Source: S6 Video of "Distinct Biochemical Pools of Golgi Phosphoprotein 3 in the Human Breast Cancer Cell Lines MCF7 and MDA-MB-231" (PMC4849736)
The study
The authors compare the Golgi protein GOLPH3 in three human breast cell lines: non-tumorigenic MCF 10A and the cancer lines MDA-MB-231 and MCF7. They use cell fractionation, immunofluorescence, live imaging and photobleaching.

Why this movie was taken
It accompanies live imaging of GFP-GOLPH3. Other GFP-tagged proteins that enter trafficking pathways at the Golgi were filmed in the same lines for comparison. Here living cells transiently express GFP-GGA1, a coat protein that associates with the Golgi; no drug treatment is mentioned. Three panels, labelled left to right MCF10A, MDA-MB-231 and MCF 7, are shown in greyscale; bright signal is GFP-GGA1. Widefield fluorescence, 63x oil objective, 37°C, 14-18 h after transfection. The printed clock (minutes:seconds) runs from 00:00 to 00:29 over 120 frames, so about 0.25 s per frame if evenly spaced. No scale bar is visible in the frames seen.

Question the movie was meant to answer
Where is GFP-GGA1 in each cell line, do any labelled structures move, in which directions and how often, and how do the three lines compare?

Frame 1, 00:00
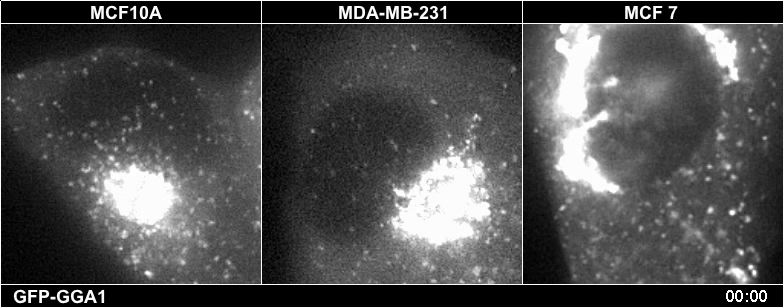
GGA1 is a clathrin adaptor that cycles between cytosol and membrane. In other cells, Arf-GTP recruits it to the trans-Golgi network, where it binds sorting signals in cargo receptors such as the mannose 6-phosphate receptors and helps load them into clathrin-coated carriers bound for endosomes. Carriers leaving the Golgi usually travel along microtubules. The movie asks whether GGA1-bearing structures leave the Golgi, which way they go, and whether the cancer lines differ from MCF10A, as a comparison for GOLPH3.

At the start, all three cells hold most of their GFP-GGA1 on juxtanuclear membranes, probably the trans-Golgi network, though no second marker confirms this. The MCF10A cell has one compact mass ringed by many puncta. The MDA-MB-231 cell has a broader, lobed mass with short projections on its nuclear side and a string of puncta leading away, which could be carriers on a shared track or a beaded tubule. In the MCF7 cell, the membranes lie as separate segments along opposite sides of the nucleus, with puncta scattered through the cytoplasm. The haze outlining the darker nuclei fits a cytosolic GGA1 pool, plus out-of-focus light. Saturation hides the Golgi's interior, transient expression makes brightness a poor measure between lines, and one frame cannot show movement.

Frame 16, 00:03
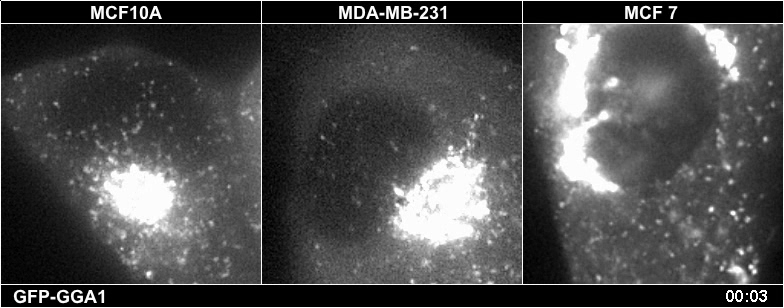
In the MDA-MB-231 cell a GGA1-bearing punctum is already being transported. It starts in the cytoplasm just beyond the nuclear pole, about a quarter of a nuclear length from the Golgi edge, and moves in a nearly straight line over the nucleus, covering about 36% of the nuclear length in just under 4 s. For a typical nucleus of 12-18 µm that is roughly 1.2-1.7 µm/s, which fits a motor-driven run on a microtubule better than free diffusion. It is moving when the movie starts, so its origin is unknown, although small puncta lie in a row between its entry point and the Golgi.

The Golgi-associated GGA1 membranes in all three cells keep their overall shape. The string of puncta at the MDA-MB-231 Golgi corner stays attached, its beads only changing spacing and brightness. A file of running carriers should have dispersed by now, so a beaded tubule or a row of paused or tethered carriers is more likely. In the MCF7 cell, the knobbed projections and the larger peripheral puncta stay put.

In the MCF10A cell, a dim punctum begins to move away from a bright one over the nucleus near the end of the interval, while most others shift locally. The stable brightness doesn't mean GGA1 is static, because coat adaptors usually exchange with cytosol, which uniform labelling cannot reveal.

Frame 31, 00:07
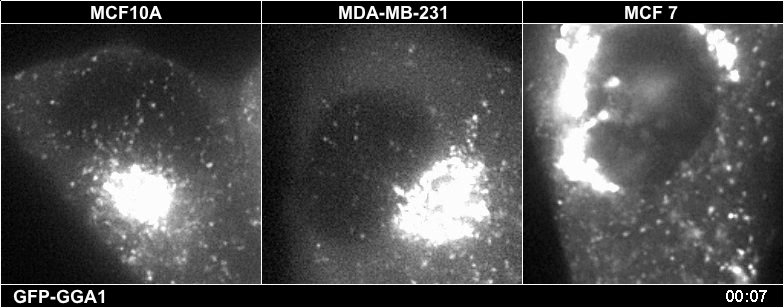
The MDA-MB-231 punctum finishes its run over the nucleus and stops abruptly. It covers another 45% of the nuclear length in under 4 s, roughly 1.5-2 µm/s for a typical nucleus, and is then parked near the far pole. A fainter punctum runs just ahead of it on the same line, so the two may be carriers sharing a microtubule, or parts of one elongated carrier. As the first stops, a second bright punctum enters over the nucleus at the place where the first one did.

The beaded string at the Golgi corner produces the best candidate for a carrier release. At about 00:06 its tip bead grows a short curved extension, which breaks within about half a second and leaves a small free punctum moving outward. This looks like a tubule being pulled out and cut, but a faint punctum already lay beside the tip, so a neighbour touching and leaving again is possible.

In the MCF10A cell, the dim punctum that left the bright one over the nucleus keeps moving away from the Golgi at about 1 µm/s, assuming the panels share a scale. In the MCF7 cell, the Golgi segments, knobbed projections and larger peripheral clusters stay put while small puncta shift locally. Directed movement is therefore not confined to the cancer cell filmed here.

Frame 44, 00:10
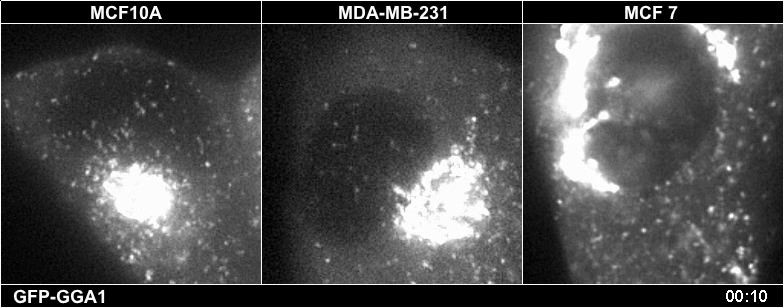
A second GGA1-bearing punctum now follows the first across the MDA-MB-231 nucleus. It takes almost the same line, covering roughly a third of the nuclear length in just over 3 s, while the earlier punctum stays parked near the far pole. For a nucleus of ordinary size it averages about 1.2-1.8 µm/s, with a brief slowing early on and then a steadier run. Two carriers using one line in succession point to a shared track, probably a microtubule above or below the nucleus. It is not seen leaving the Golgi.

The small punctum freed from the tip of the beaded string moves about 2 µm outward by 00:09 and stops. At about 00:09 the tip bead extends again, and another small punctum separates, moves about 1 µm and halts. Each could be a carrier cut from a tubule tip, although the rest of the string keeps its form and fission itself cannot be resolved. The short projection facing the nucleus persists.

In the MCF10A cell, the dim moving punctum reaches a bright, stable one near the nuclear edge at about 00:08 and can no longer be told apart from it. In the MCF7 cell, the Golgi segments and knobbed projections stay fixed, while a group of cytoplasmic spots begins to appear as a continuous line ending in a bead, possibly a tubule coming into focus.

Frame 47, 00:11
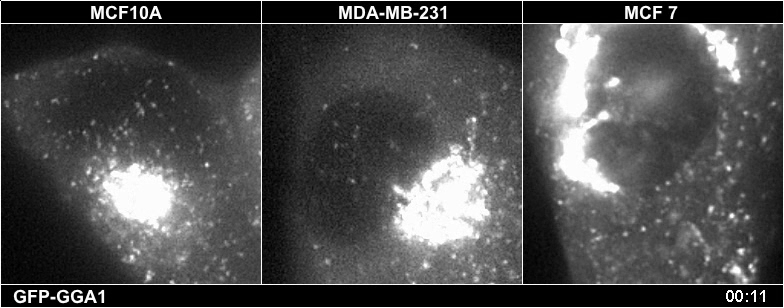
Over less than a second, the second punctum over the MDA-MB-231 nucleus advances and slows. It moves a further 6-7% of the nuclear length along the same line, beside the Golgi's nuclear face. For a typical nucleus that is about 1 µm, averaging 1-1.5 µm/s, with nearly all of it in the first half second. A step this short can't by itself exclude diffusion, but it continues a straight run of several seconds, so motor transport with a slowing or pause is more likely. The parked punctum and other neighbours over the nucleus barely move, so whole-cell drift is an unlikely cause.

The beaded string and the short projection facing the nucleus remain joined to the Golgi, and the small puncta that separated from the string's tip stay near where they stopped. In the MCF7 cell, the Golgi segments and knobbed projections are unchanged, and the curved labelled structure persists in the cytoplasm, possibly a tubule or an endosome edge. MCF10A puncta shift only slightly. This interval reveals no difference between the lines.

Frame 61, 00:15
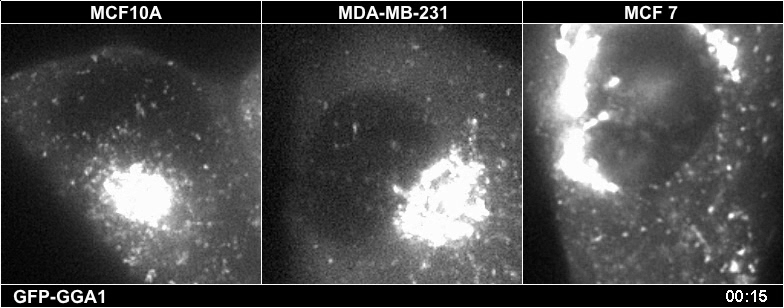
Two carriers that used the same line now meet over the MDA-MB-231 nucleus. The second punctum pauses for about a second, then covers roughly 30% of the nuclear length in about 2 s, near 2 µm/s for a typical nucleus and in the range of microtubule motors. It stops beside the first, which had parked there, and a brighter, elongated structure remains. Tethering or fusion is possible, but widefield overlap would look the same. Stopping at the same place suggests a shared obstacle, track end or docking site.

In the MCF10A cell, a punctum over the nucleus that had been held in place sets off and moves away from the Golgi. It covers about 2.5-3 µm in roughly 3 s if the panels share a scale, or about 1 µm/s. This pause-to-run switch is again typical of motor transport, so such runs occur in the non-tumorigenic cell too.

The MDA-MB-231 beaded string and nuclear-facing projection stay attached. In the MCF7 cell, the curved structure persists as a beaded line with a bright bead fixed at one end, which fits one tubule better than independent carriers, while the Golgi segments stay anchored.

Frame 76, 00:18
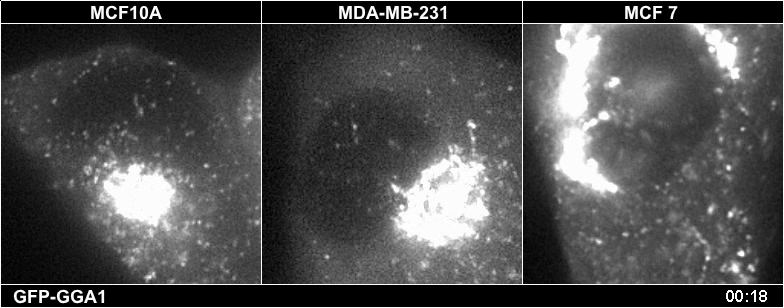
In the MCF7 cell, the curved GGA1-bearing structure begins to extend. From about 00:17 a fine beaded tail emerges beyond its end bead and lengthens over the next second or so, while the bead and the shaft stay in place. A tubule pulled out along a microtubule would look like this, but carriers lining up beyond the bead or a tail coming into focus are alternatives. The Golgi segments and knobbed projections hold.

The apparent convergence over the MDA-MB-231 nucleus now looks less like fusion. The elongated structure resolves into a bright punctum that stays in place and a fainter one about 1 µm away, joined by weak signal. Two carriers paused or tethered side by side would explain this better than completed fusion, although a stretched or constricting tubule is also possible. The beaded string at the Golgi corner stays attached while its end broadens into a small hook, fitting a flexible tubule with GGA1-coated patches, or tethered carriers jostling.

In the MCF10A cell, the punctum that had run away from the Golgi rests for about 1.5 s over the nucleus and then moves on in the same general direction. Run, pause and renewed run is usual for cargo on microtubules, and shows that a stationary punctum need not be permanently anchored.

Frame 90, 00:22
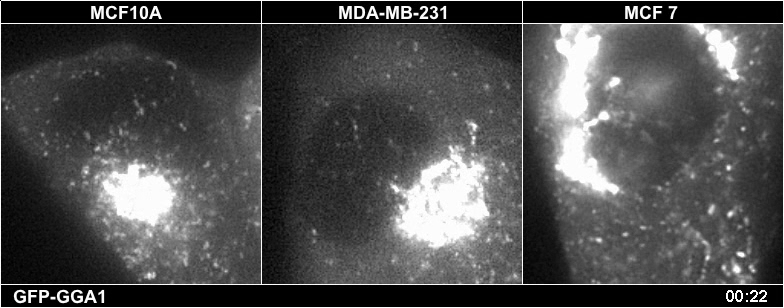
The MCF7 cell now gives the best evidence for a GGA1-coated tubule. The curved structure holds its shaft and end bead, while its beaded tail lengthens further until about 00:20 and then stays extended. Its growth since first appearing is roughly 1 µm/s if the panels share a scale, within the range of motor-driven tubule extension. Closely spaced endosomes on one track remain possible. The knobbed Golgi projection also stays linked by a narrow neck, without visible scission.

In the MDA-MB-231 cell, the paired puncta over the nucleus spread into a short row of three beads that stays in place, fitting tethered carriers or a beaded tubule more than completed fusion. The hooked string keeps its position. A punctum near the nuclear pole, on the side away from the Golgi, moves slowly toward the Golgi side.

In the MCF10A cell, a bright punctum over the nucleus creeps slowly away from the Golgi and by 00:22 stretches into a doublet. A much fainter punctum separates from its neighbourhood at about 00:18 and moves steadily ahead at about 1 µm/s, far enough in this interval to suggest a motor run. No departure from the main Golgi mass can be followed in any line.

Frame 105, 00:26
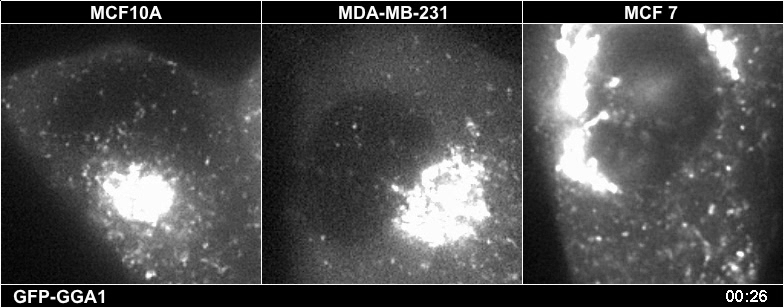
In the MCF10A cell, a GGA1-bearing structure over the nucleus divides. The doublet separates by about 00:23, one punctum staying put while the other moves about 2 µm away from the Golgi in roughly 2 s and stops. Fission of a small endosome or tubule under motor pull would explain this, although two overlapping carriers parting would look alike. The fainter punctum seen earlier keeps running ahead of them. Another punctum near the far side of the nucleus drifts the opposite way, toward the Golgi.

In the MCF7 cell, the curved structure loses its far tail between about 00:24 and 00:25 while the shaft and bead hold. Fission, retraction, coat loss or defocus could each do this; a punctum remains near the lost tip but can't be shown to be the released piece. Nearby, an elongated structure that had kept its place breaks its connection at about 00:25. One end moves up beside a brighter punctum, giving a short-lived row, and starts to travel past it. This is a candidate carrier leaving an endosomal tubule.

In the MDA-MB-231 cell, beads in the middle of the Golgi-corner string dim, weakening its visible link to the Golgi, without a traceable departure. The row of puncta over the nucleus stays in place. A cytoplasmic punctum beyond the far nuclear pole moves outward.

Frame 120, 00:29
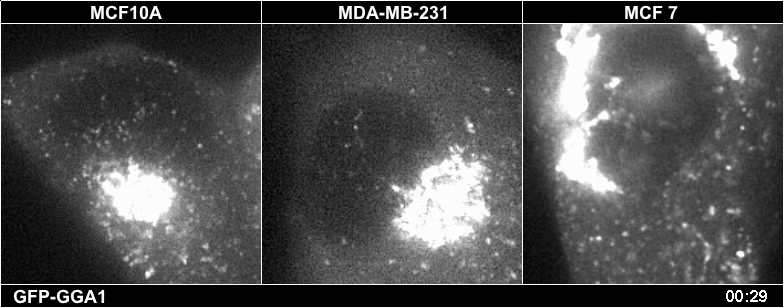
The MCF7 cell shows a clear transport run. The punctum that separated from the elongated structure moves away through the cytoplasm, toward the Golgi segment on that side of the nucleus. It covers about 4 µm in just over 2 s, or roughly 1.7 µm/s if the panels share a scale, then slows and fades. The row it left behind shrinks to two close spots that stay put. The curved structure keeps its shaft and bead, and over the last two seconds a fine tail reappears roughly where the earlier one was lost. This favours re-extension, regained coat or refocusing over a single permanent fission.

Over the MDA-MB-231 nucleus, the brightest punctum holds while neighbours shift along the same line. The outer beads of the Golgi-corner string keep their place, but the beads joining them to the Golgi are no longer visible. The cluster may have detached without moving off, or the link lost coat or focus. Another punctum advances along the nuclear pole toward the Golgi. In the MCF10A cell, the faint runner is followed until about 00:27, nearing the far side of the nucleus.

Across 29 seconds, GGA1 stays concentrated on juxtanuclear membranes in all three cells, and motor-like runs occur in all three. No punctum was followed out of a main Golgi mass, and one cell per line, with unequal puncta density, cannot establish a difference in motility.

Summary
In other cells, Arf-GTP recruits GGA1 from the cytosol to trans-Golgi membranes, where it helps load cargo receptors into clathrin-coated carriers bound for endosomes; GGAs also act on endosomes (PMC6627992). Here, GFP-GGA1 stays concentrated on juxtanuclear membranes, probably trans-Golgi, from 00:00 to 00:29. They form a compact mass in the MCF10A cell, a lobed mass in the MDA-MB-231 cell and separate segments beside the MCF7 nucleus. Most smaller puncta jitter, rearrange locally or change focus.

A minority are transported in every cell. In MDA-MB-231, two puncta cross most of the nucleus in turn along one line, at 00:00-00:07 and 00:06-00:14, at roughly 1-2 µm/s for a typical nucleus, and stop at the same place. In MCF10A, puncta run over the nucleus at about 1 µm/s (00:02-00:08, 00:12-00:19 with a pause, and 00:18-00:27), and one structure divides at about 00:23. In MCF7, a punctum separates from an elongated structure at about 00:25 and runs at roughly 1.7 µm/s, and a curved, probably tubular structure extends a tail from 00:17, loses it by 00:25 and regains it by 00:29. Twice, at 00:06-00:07 and about 00:09, a small punctum separates from the tip of the beaded string at the MDA-MB-231 Golgi corner.

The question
The movie answers this partly. Location is clear: all three lines hold GFP-GGA1 mainly on juxtanuclear membranes, with scattered puncta and a diffuse, probably cytosolic pool (00:00 and 00:29). Labelled structures move directionally in all three cells, with speeds and pauses that fit microtubule motors. Directions vary: across the nucleus in MDA-MB-231, away from the Golgi in the clearest MCF10A runs, and toward a Golgi segment in the MCF7 run. No punctum was followed out of a main Golgi mass; the nearest candidates are the two small puncta from the MDA-MB-231 string. Frequency can't be given reliably, because crowded puncta, especially in MCF10A, make identities uncertain. One cell per line, with unequal density and no scale bar, cannot establish a difference between lines, and the movie gives no sign that directed movement is peculiar to the cancer lines.

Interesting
1. The tip of the MDA-MB-231 string extends and sheds a small punctum twice within about 4 s, and by 00:29 its visible link to the Golgi is lost. It may be a trans-Golgi tubule releasing carriers at its tip. Confidence is moderate for separation, low for fission. Confocal z-stacks with TGN46, clathrin and mannose 6-phosphate receptor would distinguish fission from a passing neighbour, coat loss or defocus.

2. Two puncta cross the MDA-MB-231 nucleus on the same line, stop together and leave a row of beads for about 14 s. They could share one microtubule with a docking site or obstacle. Confidence is high for directed movement, moderate for a shared track, low for tethering. Two-colour imaging with microtubules and endosomal Rabs, then nocodazole, would test this.

3. The MCF7 curved structure extends, loses and regains its tail, while a punctum leaves a structure beside it. GGA1 may mark endosomal tubules that extend, retract and divide. Confidence is moderate for a tubule, low for the mechanism. A membrane marker with a sorting nexin or transferrin label would separate membrane movement from coat loss.

